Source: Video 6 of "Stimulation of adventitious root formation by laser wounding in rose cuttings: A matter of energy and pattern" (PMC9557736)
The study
The authors use a CO2 laser to remove bark layers near the base of leafy single-node rose stem cuttings, in different patterns and at different energies, with or without the auxin IBA, and assess adventitious root formation (new roots arising from the stem).

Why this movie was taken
It follows one cutting from experiment 1 over weeks. By file number it should be the rootstock Rosa canina 'Pfänder' R02-6 with IBA (1 mg/L); genotype and auxin treatment are not printed in the frames, so this is not certain. Two lengthwise laser strips (about 14 x 1.7 mm, 5.9 J/cm2) were made, one on the axillary bud side and one opposite. The cutting base is submerged in a hydroponic box and photographed by a webcam under an LED strip, about every 2 h; the paper gives 28 days of culture. No fluorescent marker or stain is described; the colours are not a label. Single panel, no clock. Scale bar 10 mm.

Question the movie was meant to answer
Do callus (wound-repair tissue) or roots form on the wounded cutting, and if so where and when?

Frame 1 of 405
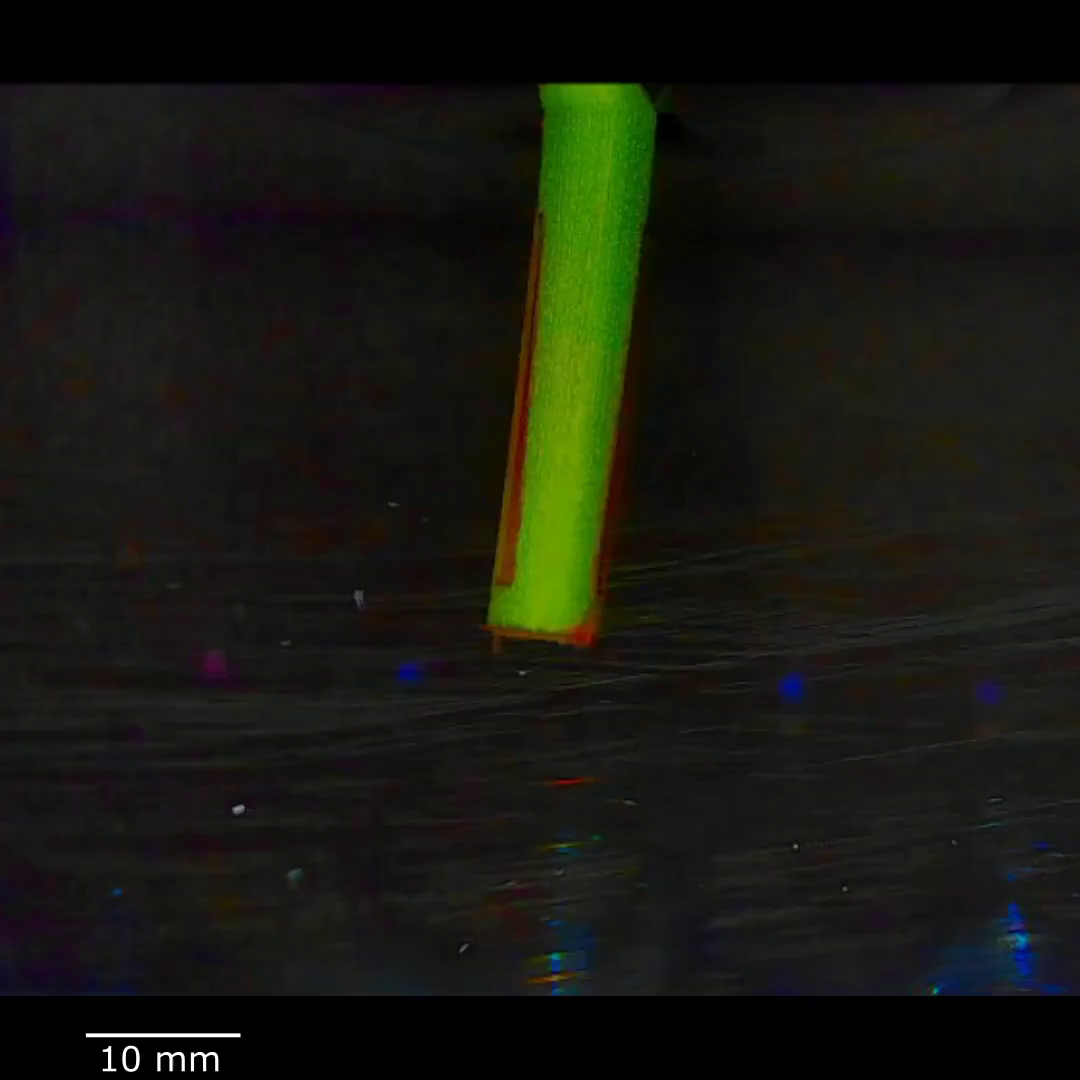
This is a leafy rose stem segment that has lost its root system and must seal its wounds and build new roots from stem cells. Beneath the epidermis lie a photosynthetic cortex, phloem, a thin vascular cambium, then wood and pith. In cuttings generally, leaf and bud supply sugars and auxin that move down toward the base; in petunia, polar transport gives an early auxin peak in the rooting zone (PMC4814496). Wound signals and auxin then prompt cambial and phloem-associated cells to divide, producing callus or, if organised into primordia, adventitious roots. Supplied IBA, probably present here, is partly converted to active IAA, as shown in Arabidopsis (PMC5504571).

The laser strips remove bark along two opposite flanks, creating extra wound margins close to those competent cells and possibly interrupting downward transport locally. The experiment therefore asks whether regeneration starts along the strips, at the basal cut, or both.

At this point the cutting shows no regeneration. Both strips appear nearly edge-on as narrow, discoloured bands that stop 2–3 mm above the base, while the bark between them remains smooth and rich in chlorophyll. Each strip measures about 24 mm against the printed bar, not the stated 14 mm, so millimetre values here hold relative to that bar and true sizes could be about 0.6 times as large. The discoloration probably reflects exposed, heat-damaged or oxidised tissue. The basal cut has a thin discoloured rim, but neither it nor the strip margins carry visible swelling, callus or roots. Divisions beginning inside the stem would not be visible.

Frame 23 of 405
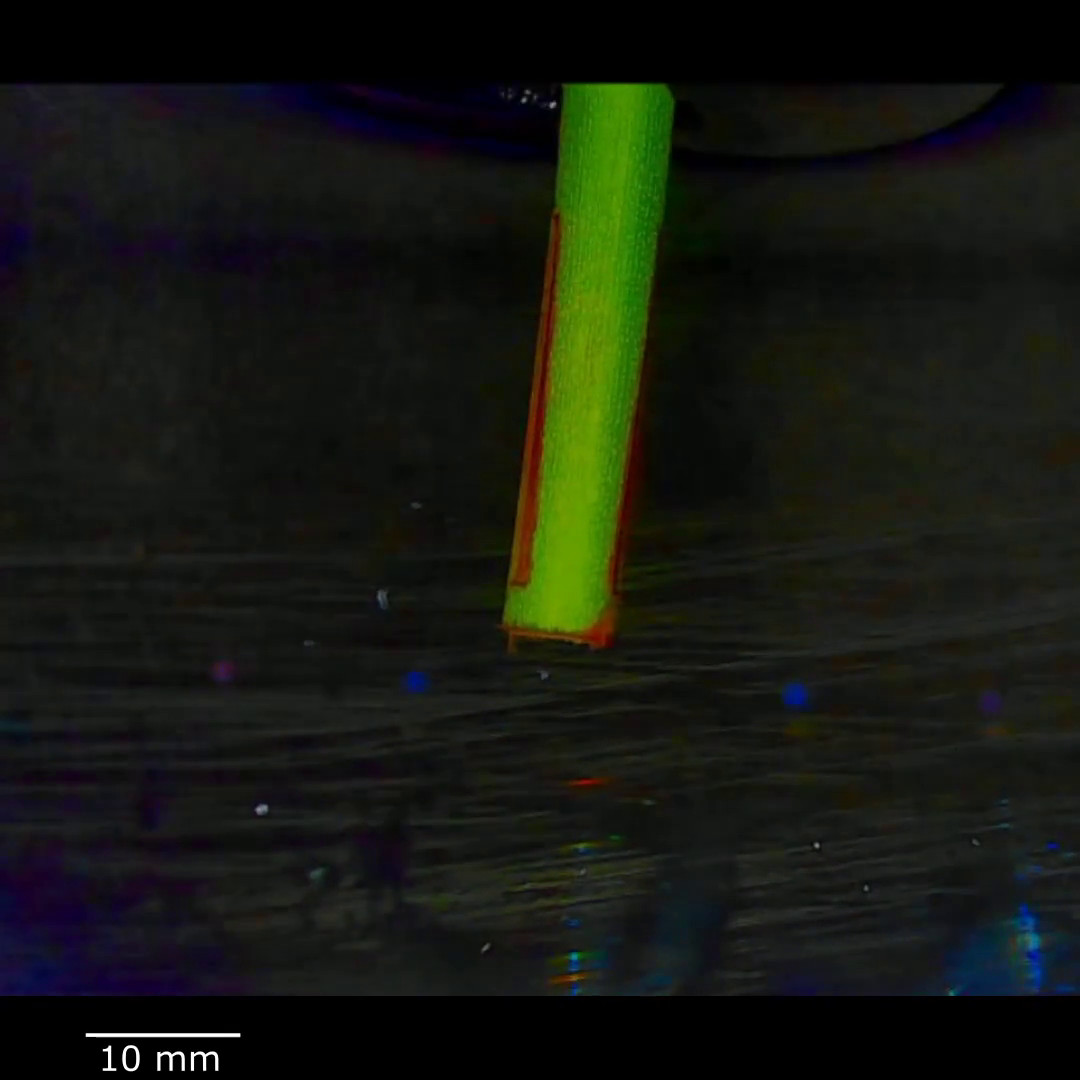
The cutting is still in the hidden, preparatory phase of regeneration. Each photograph is held for one or two frames, so at about 2 h per photograph only about a day has passed. Neither laser strip nor the basal cut has produced a bulge, callus or root, and the wound margins keep their sharp outlines. In other laser-wounded rose cuttings of the 'Pfänder' rootstock, jasmonic acid surges at the wounds on the first day and abscisic acid a day later, while auxin at the base is high at cutting and then falls (PMC11682910). Cells near the cambium and phloem would then regain the ability to divide. Those steps lie beneath the bark, so this movie can neither confirm nor exclude them.

The bark between the strips stays turgid and rich in chlorophyll, with no spreading browning, so the laser damage appears confined to the treated flanks. Pale dots in lengthwise rows along the bark have become somewhat more distinct. They are probably stomata, perhaps with gas or slightly swollen tissue beneath them under water, although sharper focus could contribute. They are not root primordia on this evidence.

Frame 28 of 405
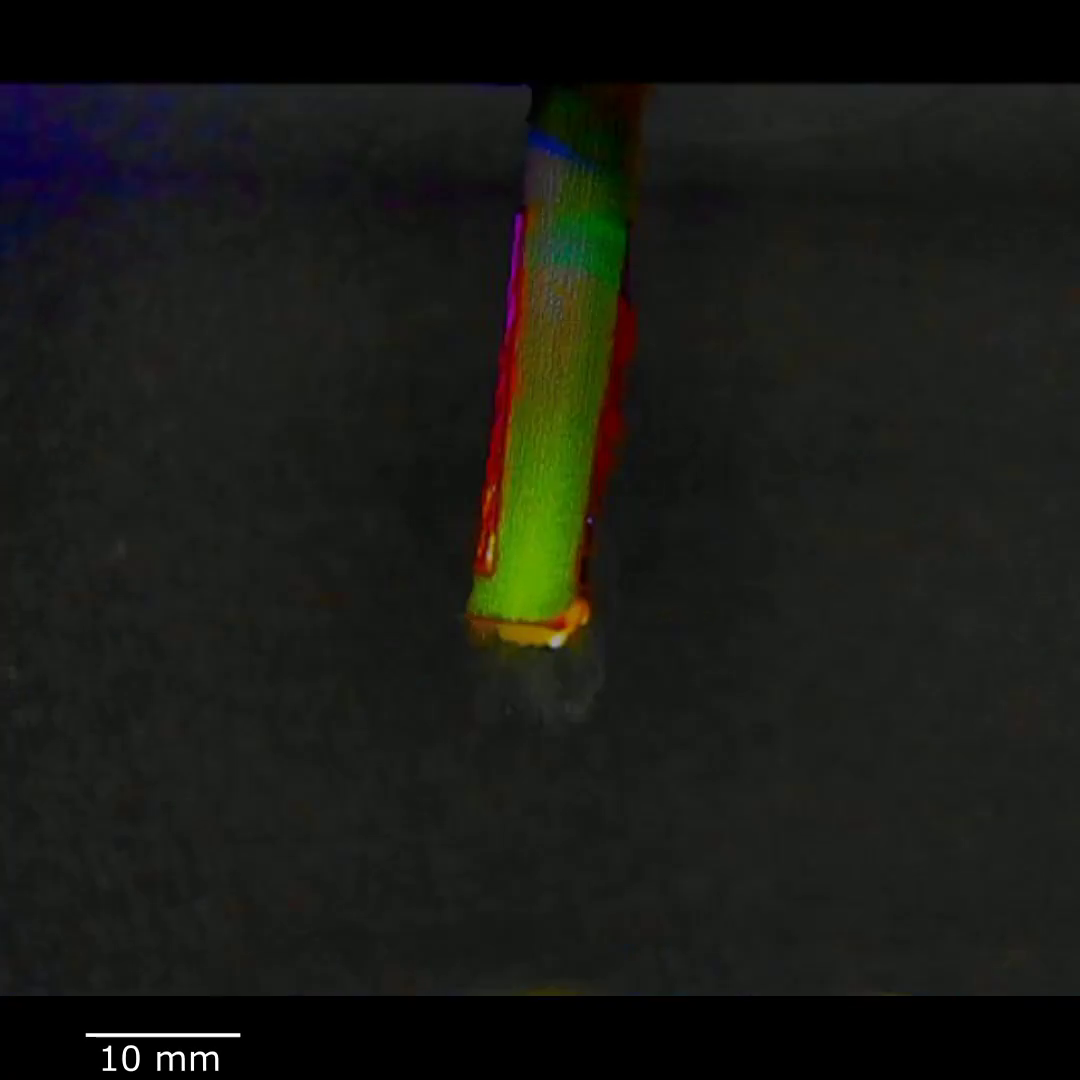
The cutting now carries callus at its basal cut: irregular pale tissue protrudes about a millimetre from the cut surface. Callus along the laser wounds is less certain. A lumpy ridge projects from one strip, but it is dull and partly translucent, unlike the opaque basal tissue, so it may be lifted, heat-killed bark, swollen dead tissue or exudate. The opposite strip has an uneven surface with pale spots near its lower end that could be early callus. No elongated root is visible.

The wounds were unchanged until one frame ago, then the whole scene, background included, altered at once. Division and expansion cannot build this much tissue in about two hours, so the recording probably skipped days, and age since cutting is unknown from here.

Cambial and phloem-associated cells along the exposed margins are probably dividing, helped by auxin and sugars arriving from the leaf. The faint cloud below the base may be leached material or microbial film. The duller upper bark coincides with changed lighting and is not evidence of chlorophyll loss.

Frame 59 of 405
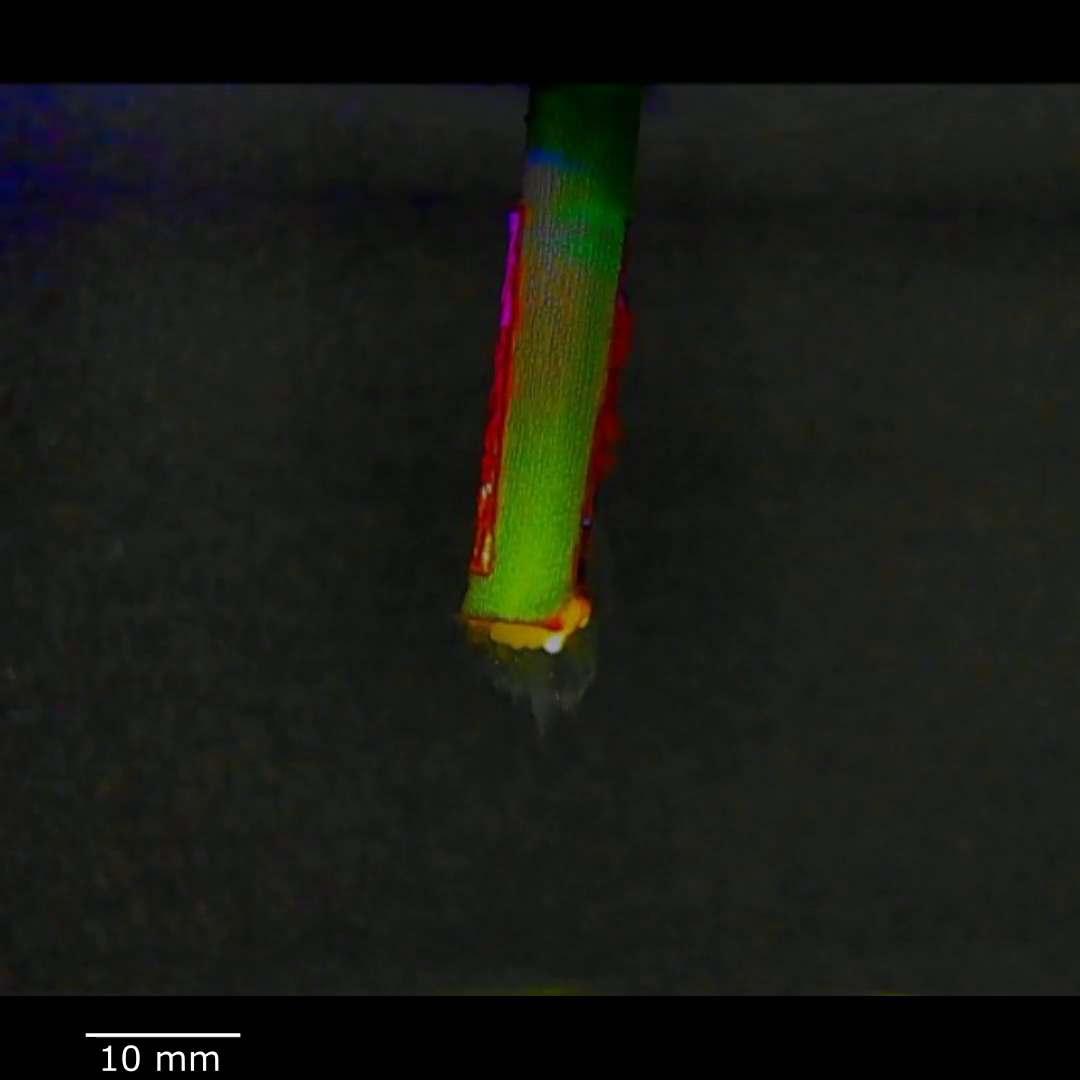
The cutting is still building no visible root, and its wound tissue changes little over roughly a day and a half by photograph count. The basal callus keeps its lumpy outline and is at most a fraction of a millimetre larger, so any division there is slow or internal. Root primordia could be organising near the cambium and phloem, but nothing breaks through the bark or callus to show it.

The two strips drift in opposite directions. The lumpy ridge thins by about 0.3 mm along its thicker part, which argues against growing callus and suits lifted dead bark or swollen gel-like material breaking down. The opposite strip thickens by up to about 0.2 mm, which could be slow callus growth but is close to what can be resolved.

The clearest change is below the cut, where the faint cloud becomes a denser, feathery veil that lengthens by about a millimetre to a downward point. Its gradual extension favours a microbial film or mucilage, probably fed by sugars and phenolics leaking from the wound. It lacks the solid, cylindrical form of a root. The bark remains turgid, without spreading decay.

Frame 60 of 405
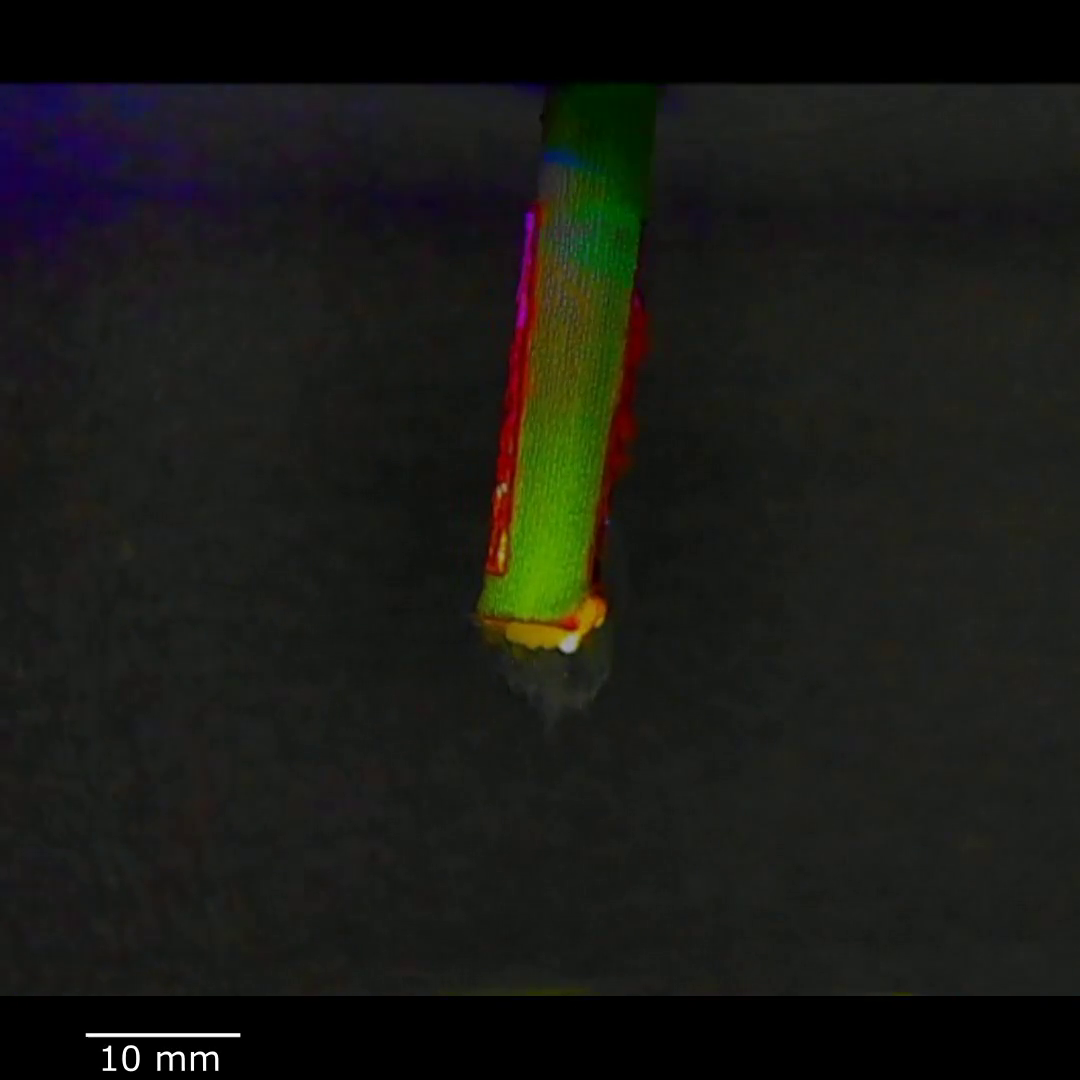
The cutting shows no new growth over this single step. The stem appears shifted sideways by about a millimetre, but fixed background texture shifts in the same direction, so this is a change of camera view and not a nudge to the cutting or bending through growth. Callus lobes, strip ridge and pale spots keep their shapes and relative positions, as expected for solid tissue over about two hours.

Because nothing was physically pushed, the step says little about how the veil below the cut is attached. Its lower point is only about 0.3 mm shorter, within what a soft film could do by settling. The veil remains best explained as a microbial film or mucilage because of its feathery, thin form. Any primordia forming inside the stem remain hidden.

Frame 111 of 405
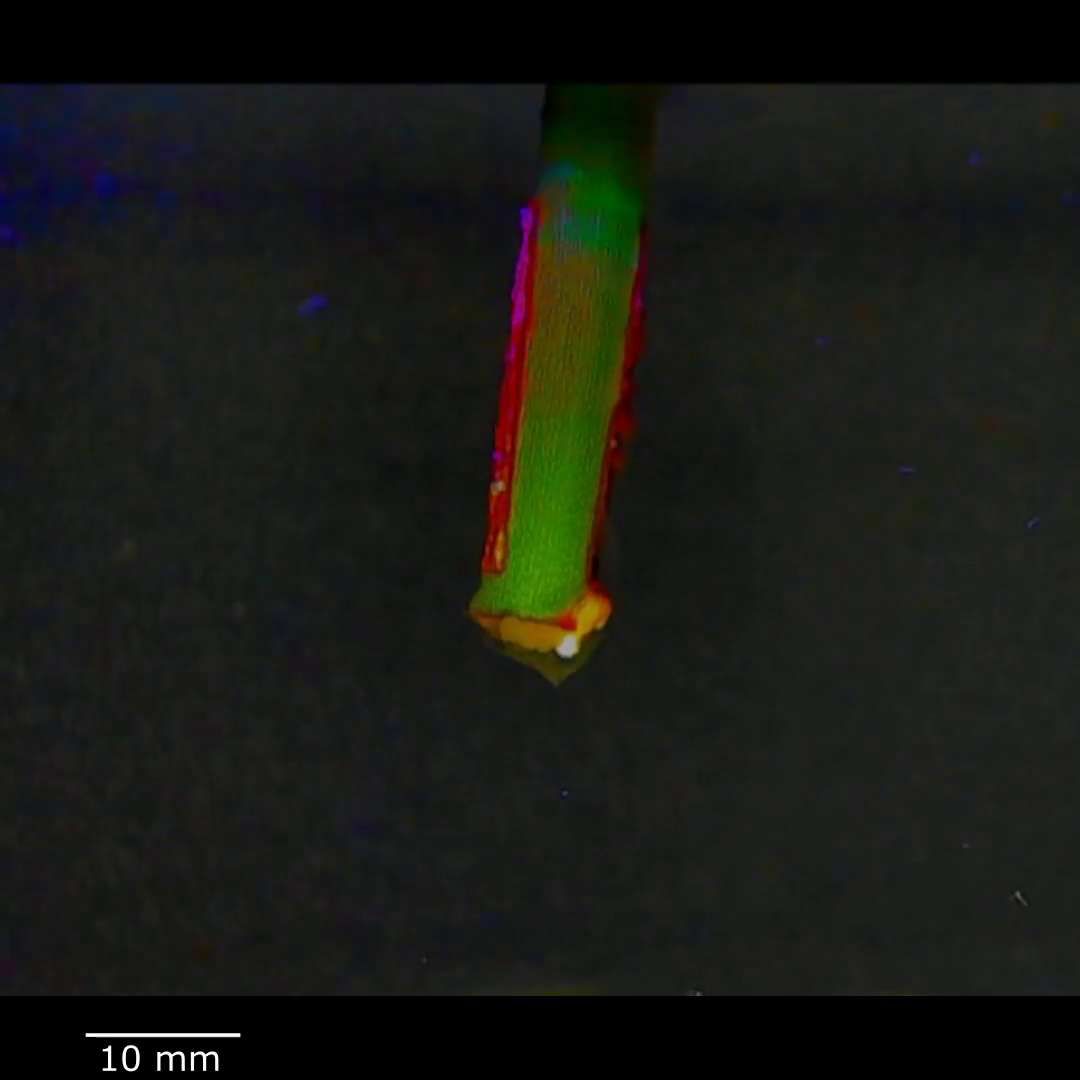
The cutting is still investing in slow wound repair at its base, with no root emerging over about two and a half days by photograph count. The basal callus spreads by a few tenths of a millimetre at both edges, so it now flares slightly beyond the stem. This suggests modest division and cell enlargement, probably fed by cells near the cambium. Its small, very pale lobe has not elongated, which argues against an emerging root tip.

The laser strips also change slowly. The dull ridge on one strip thins by a further 0.2–0.3 mm, as breaking-down dead tissue or gel would, and a tiny pale spot appears at its foot in the second half of the interval and persists, probably young callus. The opposite strip thickens steadily by about 0.3–0.4 mm, which favours living tissue growing there.

The veil below the cut steadily contracts by nearly 3 mm, turning from a feathery fringe into a compact, darker cone. A root would lengthen, so a microbial or mucilaginous film remains more likely. It may be collapsing as the sealing wound leaks less nutrient, though simple compaction would look similar. The bark shows no spreading decay, and internal primordia remain possible but unseen.

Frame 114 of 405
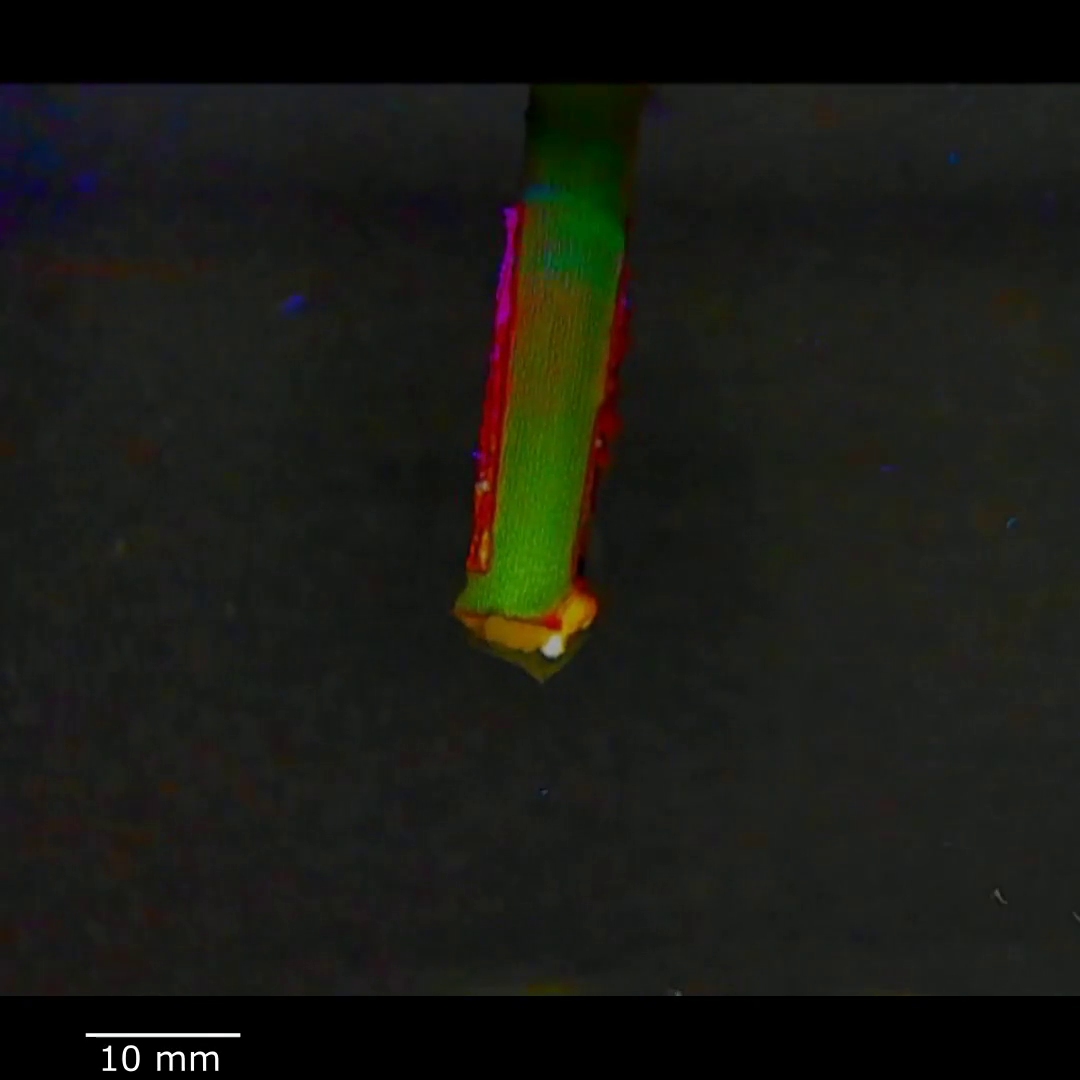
The cutting makes no visible progress in wound repair over these few frames, roughly four hours by photograph count. The basal callus keeps its lobes and slight flare, its very pale lobe does not lengthen, and no root breaks through at the base or along either laser strip. Slow division or primordium formation inside the stem could continue unseen.

The apparent sideways move in the last step is a change of camera view, because the background shifts with the cutting. The veil still keeps its compact cone shape.

The boundary between the upper bark's differently toned zones slides down by 1–2 mm relative to the top of the strips. Pigment in fixed bark cells would not migrate like this, so the boundary is probably optical and not evidence of chlorophyll loss.

